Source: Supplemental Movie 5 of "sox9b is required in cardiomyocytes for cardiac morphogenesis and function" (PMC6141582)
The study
The authors ask what the transcription factor gene sox9b does in heart muscle cells. They made a truncated, dominant-negative form (dnsox9b) that keeps the DNA-binding domain but lacks the C-terminal transactivation domain, and used Gal4/UAS with the myl7 promoter to express it only in cardiomyocytes of zebrafish embryos and larvae.

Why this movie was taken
It is one of three movies (4-6) of 72 hours post fertilization (hpf) larvae expressing dnsox9b in cardiomyocytes (Tg(myl7:Gal4VP16;UAS:dnsox9b-2A-tRFP)); separate movies show tRFP-only controls at 48 and 72 hpf and dnsox9b at 48 hpf. It is a single-panel, greyscale brightfield movie of the heart in a living larva, 20x magnification, with no fluorescent channel shown. Red text labels mark the ventricle (upper) and the atrium (lower). There is no printed clock or scale bar; the frame interval and playback speed are not stated.

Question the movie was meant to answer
What do the heart chambers look like in this larva, how do they move during the heartbeat, and what, if anything, happens to the blood?

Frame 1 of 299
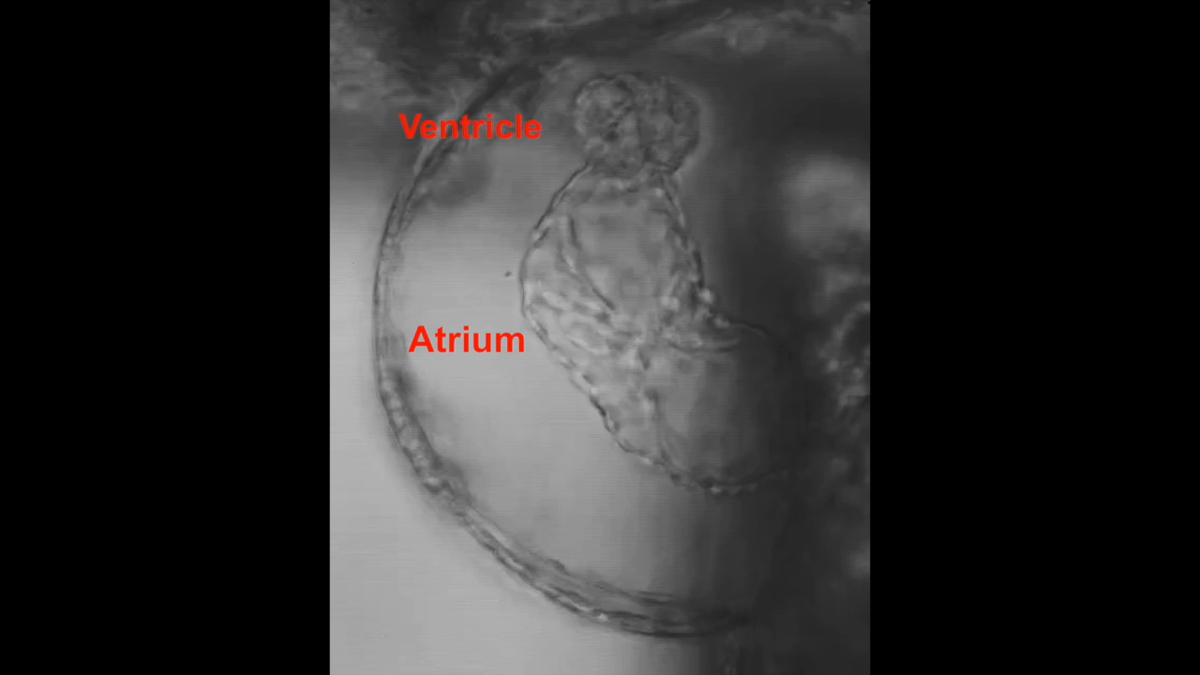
A 72 hpf zebrafish heart is a two-chambered pump. Venous blood enters the thin-walled atrium, whose contraction fills the ventricle through the atrioventricular canal, and the thicker ventricle then ejects it into the outflow tract. By this age in normal larvae the heart has looped, so the chambers lie nearly side by side, and the developing atrioventricular valve limits backflow. Here the cardiomyocytes express dnSox9b, which probably occupies Sox9 target sites without activating them. The movie therefore tests whether disturbing this program in muscle alone alters chamber form, beating and blood movement.

This heart is already clearly abnormal. The ventricle is a small, compact knob with little visible lumen, while the atrium is a long, thin-walled sac trailing from it toward the yolk. The chambers lie nearly end to end, which suggests incomplete looping or a heart drawn out straight. Clear fluid holds the pericardial wall far from the heart: this is pericardial oedema, which usually accompanies poor cardiac output but can also stretch the heart itself. Folds and streaks cross the atrial wall, and I cannot pick out a dense mass of blood cells inside. A single frame cannot separate a contracted ventricle from a permanently small one, nor show whether blood moves.

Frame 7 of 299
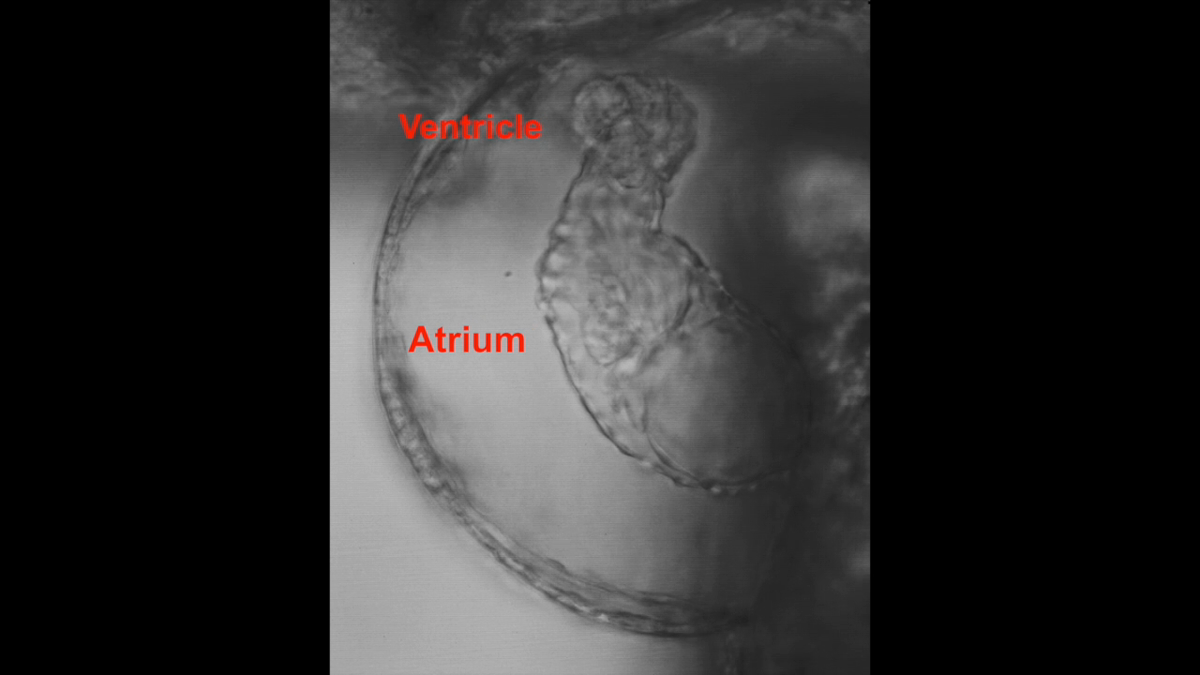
The atrium is beating, and its two ends are out of phase, as expected when contraction travels from the inflow toward the atrioventricular canal. The half nearest the ventricle narrows steadily as both walls draw in, while the deep indentation on the yolk-facing side opens and the inflow half rounds out, probably relaxing and refilling. Fluid pushed back from the contracting half could also help fill it, so this shape change does not by itself show forward flow.

As the outer wall shortens, it crinkles and an inner contour separates from it, with strands crossing a clear gap. This is probably the endocardium, set off from the myocardium by cardiac jelly, so some streaks I called wall folds may be this lining.

The ventricle keeps nearly the same compact outline; only its atrial end lengthens slightly, perhaps pulled by the atrium. I see no filling to match the atrial squeeze, and no stream of blood cells entering it.

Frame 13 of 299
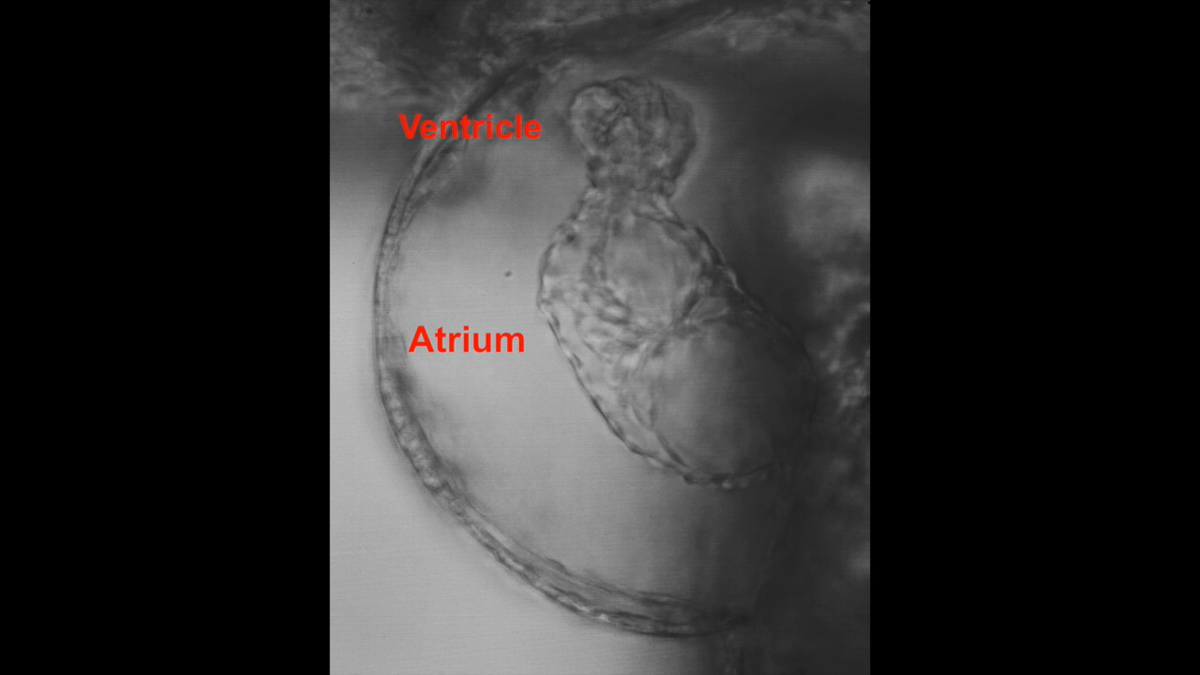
The half of the atrium nearest the ventricle is now relaxing and refilling, while the narrowed zone moves to the atrioventricular junction. The atrial shoulders spread outward, the crinkled outer wall smooths, and the long neck shortens to a tight waist just below the ventricle. This order fits contraction travelling toward the ventricle and ending at the canal.

A clear, rounded lumen opens inside this half, bounded by an inner contour that stays separate from the outer wall, which supports the endocardium and cardiac jelly reading. The inflow half's outer wall draws slightly inward, so some refilling fluid probably comes from there; backflow through the canal could also contribute, and without moving blood cells I cannot distinguish them.

The ventricle changes little: its atrial end tightens, through its own contraction or release from atrial pull, but the body neither swells nor visibly empties. The atrium has thus completed its squeeze toward the canal with no ventricular stroke so far; a delay is expected, because the canal conducts slowly (PMC8558220). Its lumen looks free of blood cells.

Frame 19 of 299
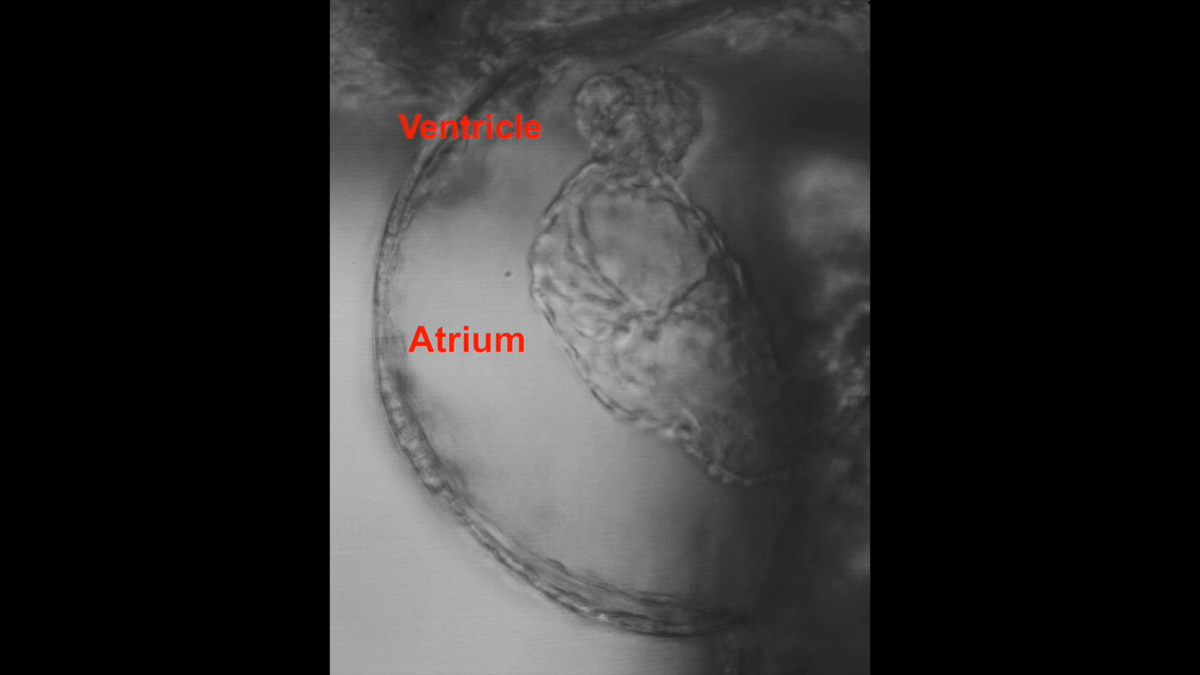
The ventricle gives its own quick jerk just as a new contraction begins at the inflow end of the atrium. Within two or three frames its atrial end is drawn toward the apex, shortening it by somewhat under a tenth, while the body rounds up and widens by about 5%. The atrial wave takes most of a beat to travel, so this sudden event is probably a weak ventricular contraction that reshapes the chamber more than it empties it. The whole ventricle also shifts away as the refilling atrial shoulders rise against it, and that part could be passive.

The inflow half's outer wall then pulls inward and crinkles, and its smooth, rounded interior gives way to bunched tissue. Over the same frames the ventricle-side lumen swells. Transfer within the atrium can explain much of that filling, but the lumen's roof opens as the neck collapses, so fluid squeezed back from the canal may contribute.

The expanding lumen pushes its lining outward faster than the outer wall moves, so the gap between them narrows, which fits endocardium pressed against compliant cardiac jelly. The lumen tapers to a point at mid-atrium, where the lining is bunched and pinched. I still see no blood cells moving through either chamber.

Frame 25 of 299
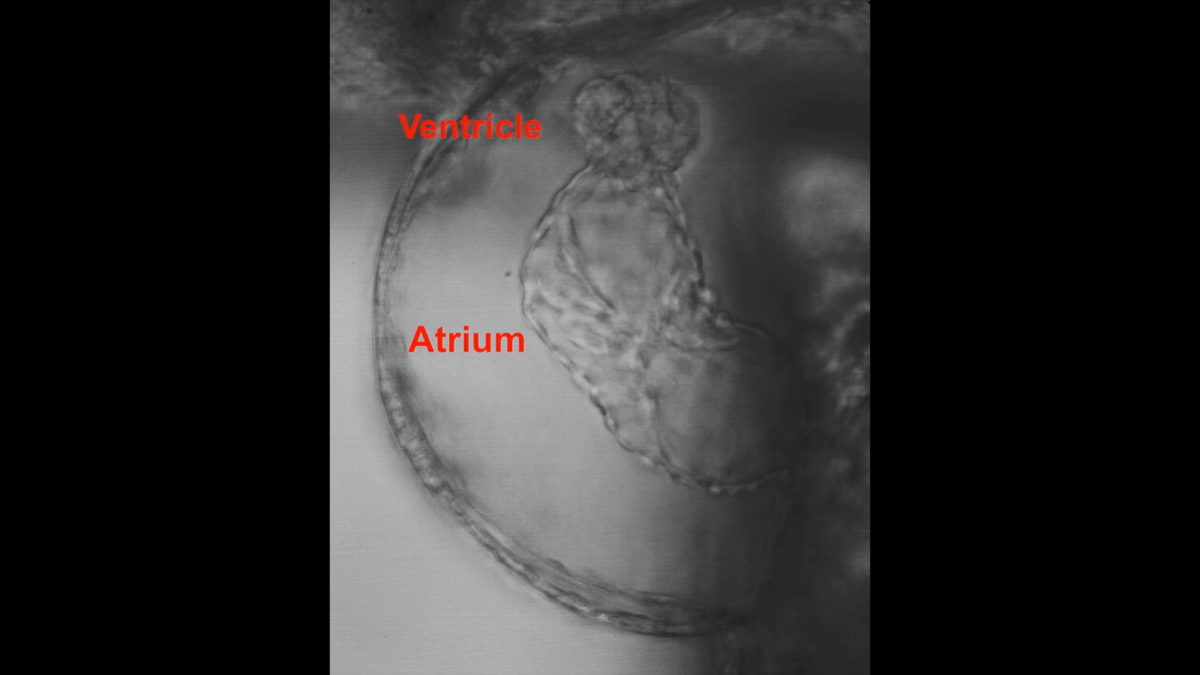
The contraction has moved from the inflow end to mid-atrium and is starting to squeeze the half next to the ventricle. The yolk-facing wall, nearly straight before, buckles into a deepening notch, bunching tissue where the narrow passage lies. Above it, the ventricle-side lumen loses its rounded outline as its yolk-facing border is pulled in, while the opposite wall bulges slightly.

Behind this wave the inflow half relaxes and refills: its end rounds out, and the lining shifts outward to frame a smooth, clear lumen. Venous return probably supplies some of this fluid, but the halves again change reciprocally, so fluid may also slosh back through the passage unless the constriction seals it. The notch resembles the indentation present at the start, suggesting that one atrial cycle is nearly complete.

The ventricle keeps its compact size, with no filling that matches the atrial squeeze. Both atrial lumens still look free of blood cells, so wall motion alone does not demonstrate circulation.

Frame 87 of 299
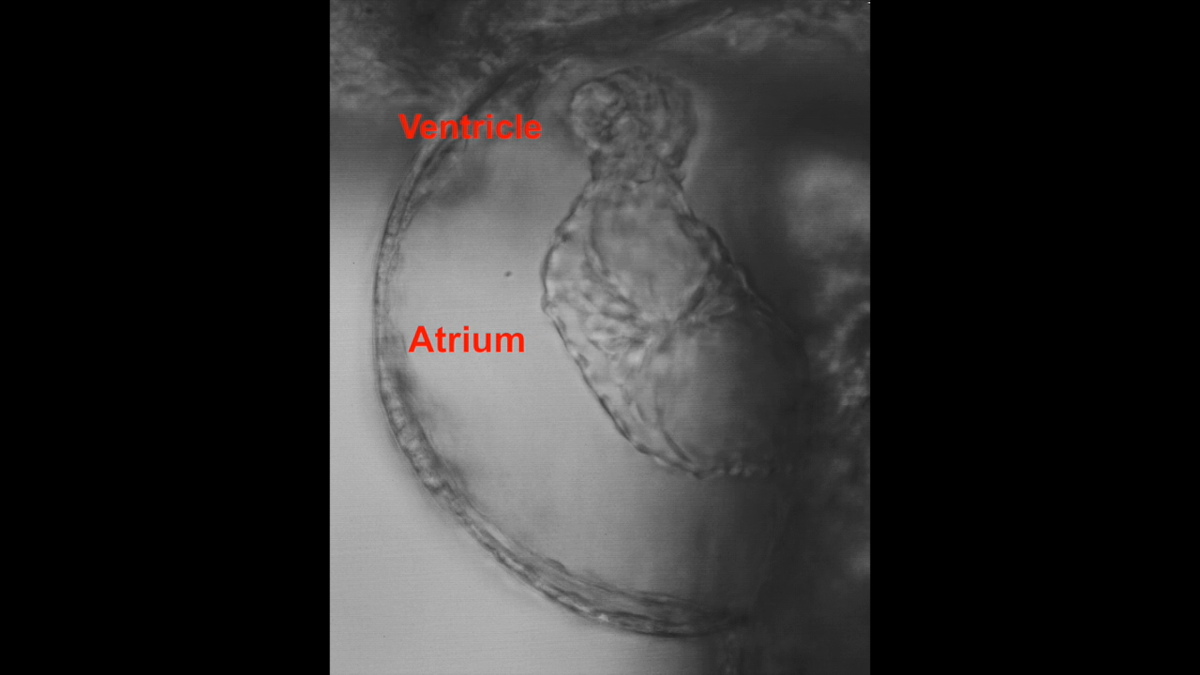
The atrium keeps a regular beat of 24 frames: the mid-atrial notch of the last frame returns one and two beats later, and each beat runs in the same order, inflow end, mid-atrium, then the half next to the ventricle. This suggests that pacemaking and atrial conduction still work.

The squeeze of the ventricle-side half is quick. Its lining crumples, nearly closing the lumen, and the neck to the ventricle lengthens. The lumen then starts to reopen while the inflow half still looks full, before that half contracts strongly. Backflow through the canal could explain this first refilling, as could passive flow from the inflow half.

The ventricle follows each of the first two atrial squeezes with one quick jerk, about frames 38–40 and 62–64: its atrial end snaps toward the apex and the body rounds up within two or three frames. The fixed delay and speed suggest a weak ventricular contraction led by the atrium. The third jerk is due in the last frames, but the ventricle has hardly moved and its neck is still drawn out, although the atrium is refilling on time. The oedema persists, and no stream of blood cells appears in either chamber.

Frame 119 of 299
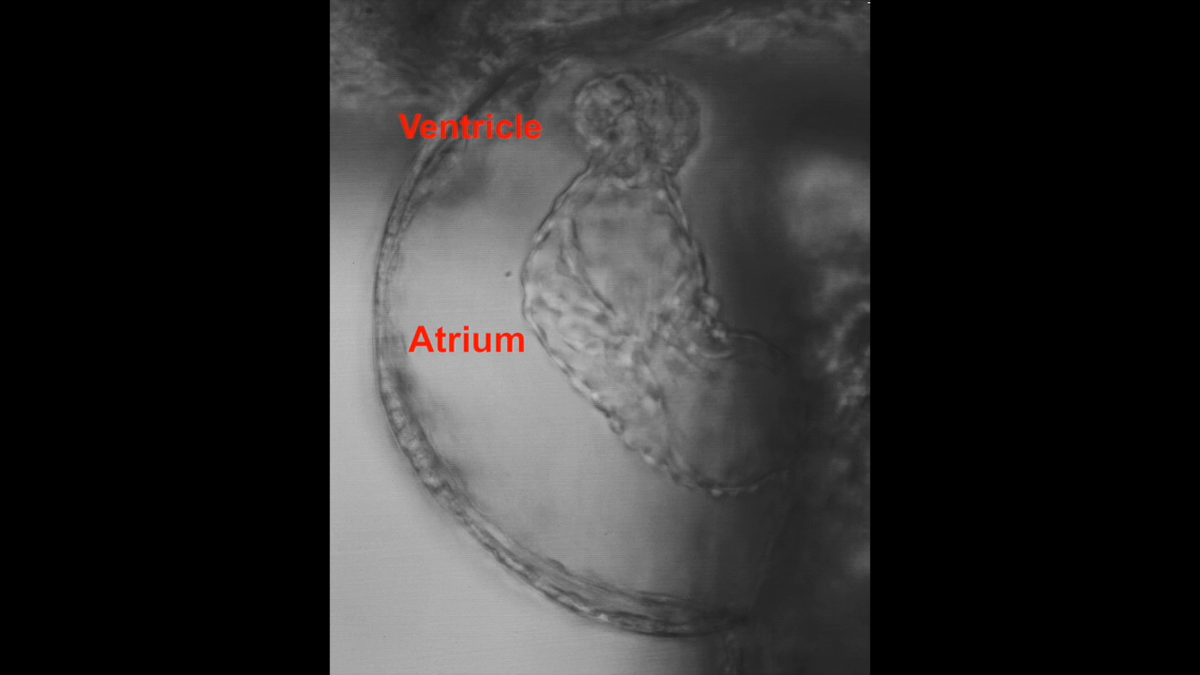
The ventricle misses a beat while the atrium carries on. The atrial inflow end contracts on time, the ventricle-side lumen fills, and the next notches form on schedule, but the ventricle does not show its usual quick shortening and rounding. Instead the refilling atrium pushes it away whole: apex and base shift together, with almost no change in the distance between them, and then settle back. The surrounding tissue stays still, so this is not a twitch of the larva. Failed conduction through the atrioventricular canal, which conducts slowly (PMC8558220), is a likely cause, but ventricular muscle that failed to respond would look the same.

During the pause the ventricle's interior opens into a smoother cleft than before, probably because fluid entered and was not expelled. The next contraction, around frames 105–111, is spread over about seven frames instead of two or three, and the cleft narrows.

The atrium returns to the same mid-atrial notch every 24 frames. A small rounded cell on the yolk-facing wall, perhaps an epicardial cell or a bulging cardiomyocyte, gives a landmark: the notch starts on its inflow side, then passes it toward the ventricle, so this is a travelling contraction. The strand-filled gap beneath the lining persists, as expected for cardiac jelly. I still see no blood cells moving through.

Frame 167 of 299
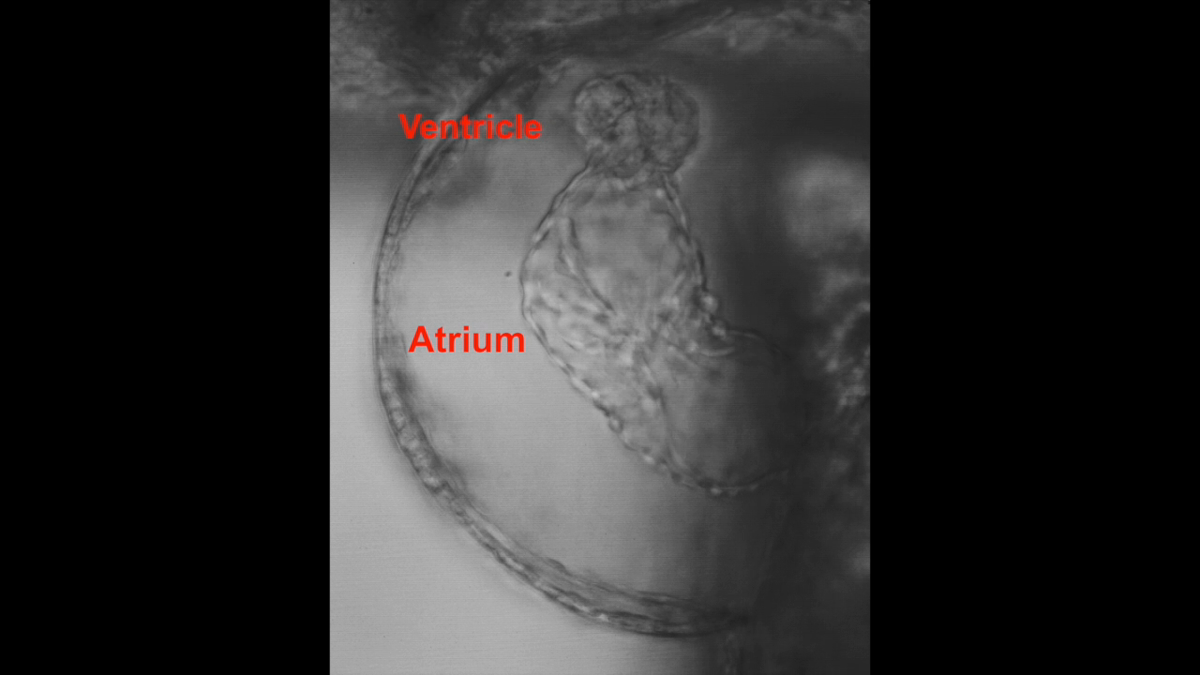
The atrium holds a stable beat: two cycles on, the oedema is unchanged and the atrial wall is back at the same notch with the same rounded cell, 24 frames per beat. The atrial tissue is neither failing further nor recovering over this stretch.

Within the beat, the half next to the ventricle empties quickly, then refills in two steps. Its lumen first reopens while the inflow half stays largely full, then enlarges further as that half contracts. An oblique fold separates the halves throughout refilling, probably narrowing the passage without sealing it.

The ventricle again follows every atrial beat, near frames 130–135 and 154–159, so one-to-one following has returned after the missed beat. These contractions still take about five frames, slower than before the pause, and the ventricle's interior cleft stays more open than in the early beats, though it narrows from one beat to the next. The ventricle may be gradually clearing fluid that it retained, or its muscle may be recovering its speed. Each stroke shortens and rounds the chamber only slightly. No blood cells cross either chamber, which argues against effective circulation of blood cells, though clear fluid could still move.

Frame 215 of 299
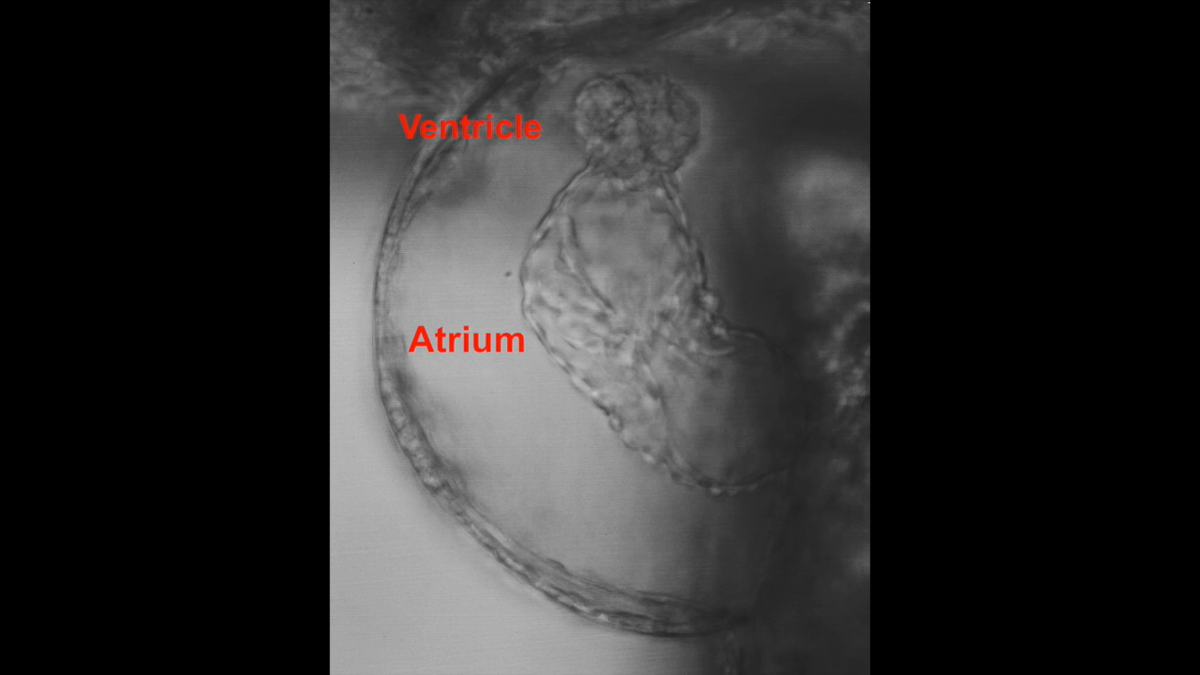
The pacemaker and atrial conduction hold a steady rhythm here: the same notch and the same rounded cell return every 24 frames, as they did over the previous interval.

Chamber form, pericardial oedema and the gap beneath the lining are unchanged, so the atrial defect looks structural, not an acute decline. In each beat the oblique fold spans the atrium while the ventricle-side lumen refills, then disappears as the new notch forms. It is therefore probably lining pleated by the shape change, not a fixed partition. On the outer side, bunched strands of lining stay at the same place through the whole beat, so clumped endocardial cells may anchor the pleat.

Just after the atrial wave reaches the canal, the ventricle contracts weakly once per beat, near frames 179–183 and 203–206: its internal creases shift, its atrial end is drawn in and its outline rounds up. The second of these is quicker, about four frames, and the interior cleft keeps narrowing, so the ventricle is still returning toward its behaviour before the missed beat. Pulling by the neck may add to the movement, but cannot easily explain why it once failed while the atrium beat on. Still no blood cells pass through either chamber.

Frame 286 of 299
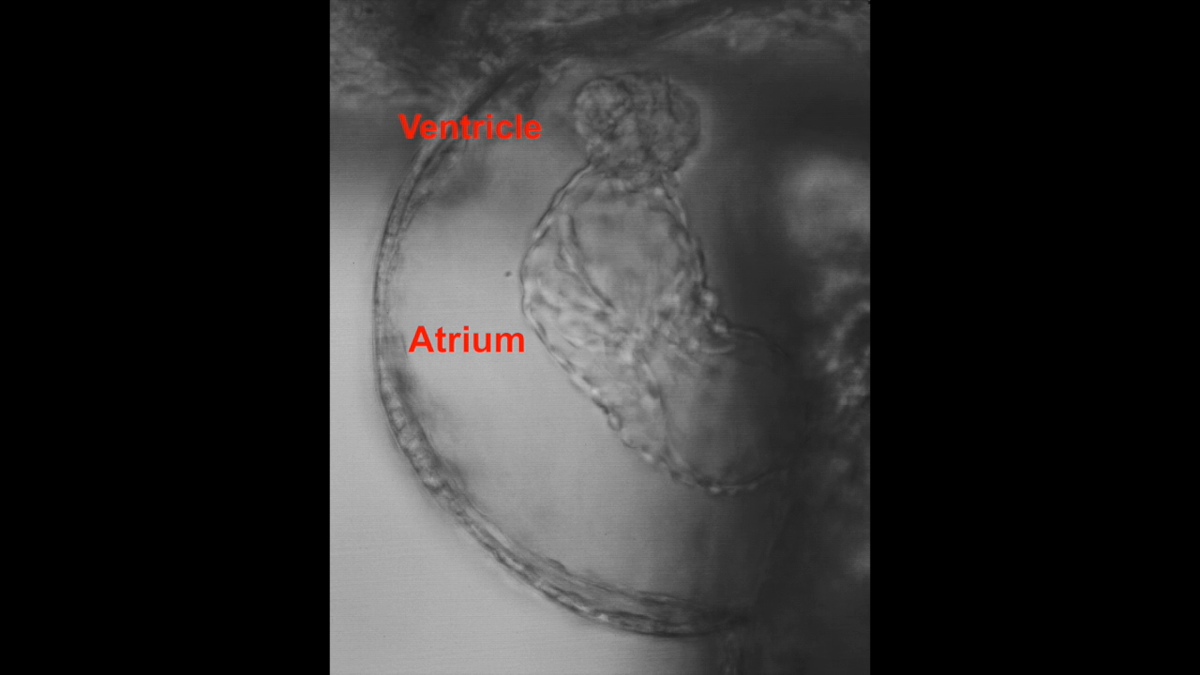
The atrium completes about three more beats and returns to nearly the same notch, so its pacemaker still holds a rhythm close to 24 frames per beat. Atrial form, the oedema and the jelly-like gap beneath the lining are unchanged: a stable, malformed heart rather than one failing as we watch.

This beat weakens the case for backflow. As the constriction climbs toward the canal, the atrial shoulder behind it already rounds out and a lumen opens there while the neck is still squeezed. That early refilling more likely comes from elastic recoil and fluid from the inflow half, whose later contraction enlarges the lumen further. Much of the atrial work may thus move fluid within the sac, though some could still leak through the canal.

The ventricle follows each of these beats with a weak contraction, near frames 229, 253 and 277. By the last one the stroke is again confined to about three frames and the interior cleft has nearly closed to its early form, so the ventricle has taken about seven beats to recover from the one it missed. It still shortens and rounds only slightly, and no blood cells cross either chamber. Whether blood cells are scarce or held elsewhere cannot be told here.

